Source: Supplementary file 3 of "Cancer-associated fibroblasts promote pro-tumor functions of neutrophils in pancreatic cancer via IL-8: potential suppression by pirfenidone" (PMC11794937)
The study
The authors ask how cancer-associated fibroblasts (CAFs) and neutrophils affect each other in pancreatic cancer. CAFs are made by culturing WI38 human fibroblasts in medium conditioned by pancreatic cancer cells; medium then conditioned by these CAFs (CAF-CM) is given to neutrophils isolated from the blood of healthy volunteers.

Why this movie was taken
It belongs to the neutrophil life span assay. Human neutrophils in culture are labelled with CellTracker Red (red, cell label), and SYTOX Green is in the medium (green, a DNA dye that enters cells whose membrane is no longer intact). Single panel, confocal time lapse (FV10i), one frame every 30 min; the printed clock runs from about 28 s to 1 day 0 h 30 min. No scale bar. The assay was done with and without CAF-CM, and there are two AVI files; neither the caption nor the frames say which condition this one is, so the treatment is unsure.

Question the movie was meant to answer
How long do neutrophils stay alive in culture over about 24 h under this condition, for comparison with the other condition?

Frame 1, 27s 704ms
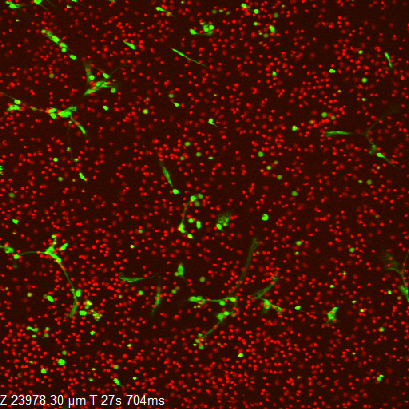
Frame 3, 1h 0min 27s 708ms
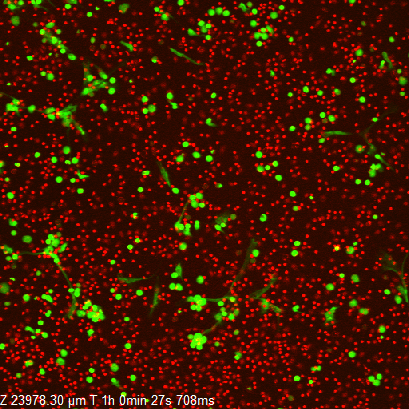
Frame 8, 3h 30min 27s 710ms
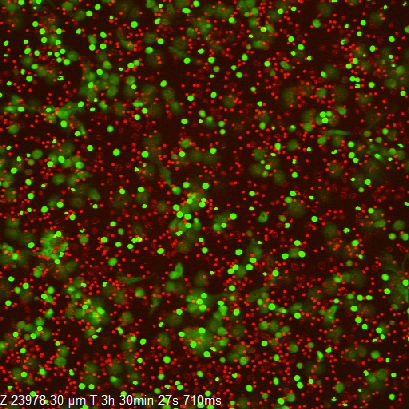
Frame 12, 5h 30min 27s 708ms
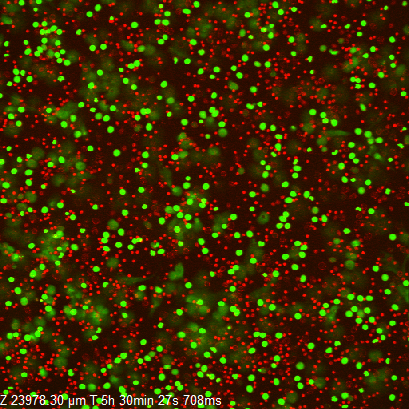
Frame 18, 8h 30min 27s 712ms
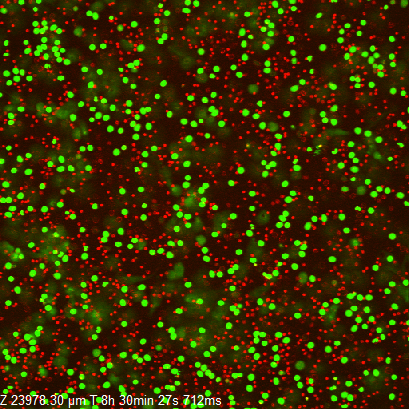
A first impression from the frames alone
Early dead nuclei dissolve into clouds, while nuclei dying from about 2 h onward hold their chromatin for many hours. Seen: nuclei that brighten in the first hour are compact, then broaden and dim, mostly by frames 5 to 8. Most nuclei first stained from about frame 4 or 5 onward stay sharp and in place, side by side with the clouds, so field-wide defocus does not explain the difference. Known: PMA-driven NETosis expands chromatin before the membrane bursts; here SYTOX entry comes first. Inference: the first cells may die with active granule proteases or PAD4 reaching the chromatin (isolation damage, activation), or swell passively. Later cells may have chromatin already condensed or their proteases spent. The age of a neutrophil at death would then set whether its corpse releases DNA, which matters for NET counts based on SYTOX area.

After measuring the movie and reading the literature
Early-dying neutrophils spill DNA; later ones stay compact
In one culture of human neutrophils, 96 of 243 nuclei that first took up a death dye in the first three hours swelled into a DNA cloud within eight hours, against 4 of 192 that first took it up at 7.5 to 16.5 hours, and a second culture showed the same trend more weakly.

No test of mechanism is possible here: there is no z-stack, inhibitor or NET marker. What can be tested is whether nuclear fate depends on when a neutrophil takes up SYTOX.

It does. In close-up, compact nuclei brighten, become a disc and widen into a faint cloud, beside nuclei that do not change. I followed each nucleus from first staining. Within eight hours, 96 of 243 classed nuclei first stained at frames 2-7 became clouds, 33 of 182 at frames 8-15, and 4 of 192 at frames 16-34. The fall is graded over about seven hours, not a switch at two hours, and most early nuclei (147 of 243) stayed compact. Strands and rosettes are not special.

The other movie agrees more weakly: 24 of 111 at frames 2-7 against 16 of 354 later. Its later counts sit at the false-call floor.

Checks ran both ways. Early clouds pasted into later frames were recovered in 97-99% of cloud+held calls. Late compact nuclei pasted into early frames were wrongly called cloud in 4-8%. Stricter thresholds lowered every fraction but kept the trend. By unblinded eye about 36 of 40 early calls were sound. Focus was steady. Lifting out of focus is unlikely but not excluded.

Most new broad blobs had a bright compact object nearby beforehand, 27 of 32 and 7 of 7, so the membrane usually leaks before the chromatin spreads; five had none.

The cause is inferred. I favour early lytic or leak-first, NET-like deaths followed by secondary necrosis of apoptotic cells with condensed chromatin. Late deaths come from compact bright-red cells, which fits. But the look of the red cell does not predict fate within a time window, which does not help. Early loss of a fragile subset would give the same curve, so 'age at death sets the outcome' is not established.

The paper plots only living area; its Results, the Discussion part read and supplement S4 do not treat nuclear fate. The nearest known work separates expanding NETs from permeabilised nuclei that never expand in one stimulated sample; leak-first DNA release is known with ionomycin; early spontaneous NETs are known without serum. One report has spontaneous NETs rising with time, the opposite. What remains new is the per-cell dependence on time of spontaneous death, in two fields. It is a modest new case of known behaviour.

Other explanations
1. Early loss of a fragile, NET-prone or isolation-damaged subset, with no change in any one cell: about 25%. For: both fates at the same hour, gradual decline. Against: nothing; not separable from ageing here.
2. Medium change (haze, dye load, serum factors): about 8%. For: median green haze rises 10 to 23-24 by fr 14-20 as clouds wane. Against: serum nuclease should dissolve late nuclei more; early held nuclei persist while others disperse. A protective change is not excluded.
3. Nuclei lifted out of focus: about 5%. Against: steady sharpness, expansion in place through intermediate discs, textured red remnants at the same spots. Needs a z-stack.
4. Detection error or crowding: explains a 4-8% floor, not 40% v 2%. Onset outweighs local green cover in a logistic fit (-1.26 v -0.57), but the two are correlated (0.53).
5. Light damage: <5%; both fates get the same dose.

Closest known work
Nearest: PMC5529471 (opened, passages): SYTOX-area live imaging over 4 h separates expanding NETs from permeabilised nuclei that never release DNA, in the same S. aureus-treated sample. Same: two corpse fates by area. Differs: added stimulus; fate not ordered by time of death.
PMC5423591 (opened, passages): ionomycin neutrophils become PI-positive first and DNA then leaks; in necrosis/apoptosis DNA stays inside. Same: leak-first order. Differs: stimulus, 3 h.
PMC5458474 (opened, passages): unstimulated neutrophils form NETs at 1-5 h without serum, with no increase over time; 2% serum prevents it. Bulk DNA, no per-cell fate.
PMC8671464 (opened): spontaneous NETs very low at 1 h and rising to 24 h with serum; opposite trend.
PMC6138659 (opened, passages): chromatin swells before membrane rupture; opposite order.
PMC6817590 (opened, passages): PAD4-calpain decondensation with ionophore.
PMC6079026 (opened, one passage): UV apoptosis v ApoNETosis.
Left as new: a per-cell fall of cloud formation with time of spontaneous death over a day. Nine searches, open-access titles and abstracts only.

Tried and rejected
Fixed-position core/annulus measure: mixed small movements with dissolution; it gave core loss in 38-56% even of late onsets at 4-12 frames, so it does not show the trend on its own. Link to strands: none. Dim red label as predictor of cloud fate: none or reversed. Retained red at late deaths: small (0.09-0.12 of nuclei). Integrated green as DNA conservation: unusable, saturation; in clouds it fell (9853 to 7005) while held rose (10736 to 12821), so loss of DNA or of light from the slice is possible. A treatment effect on cloud fraction is not claimed (one field each). 'Lost' tracks 5-12 per early bin and 37 of 229 late could hide some late clouds, though injection recovered them.

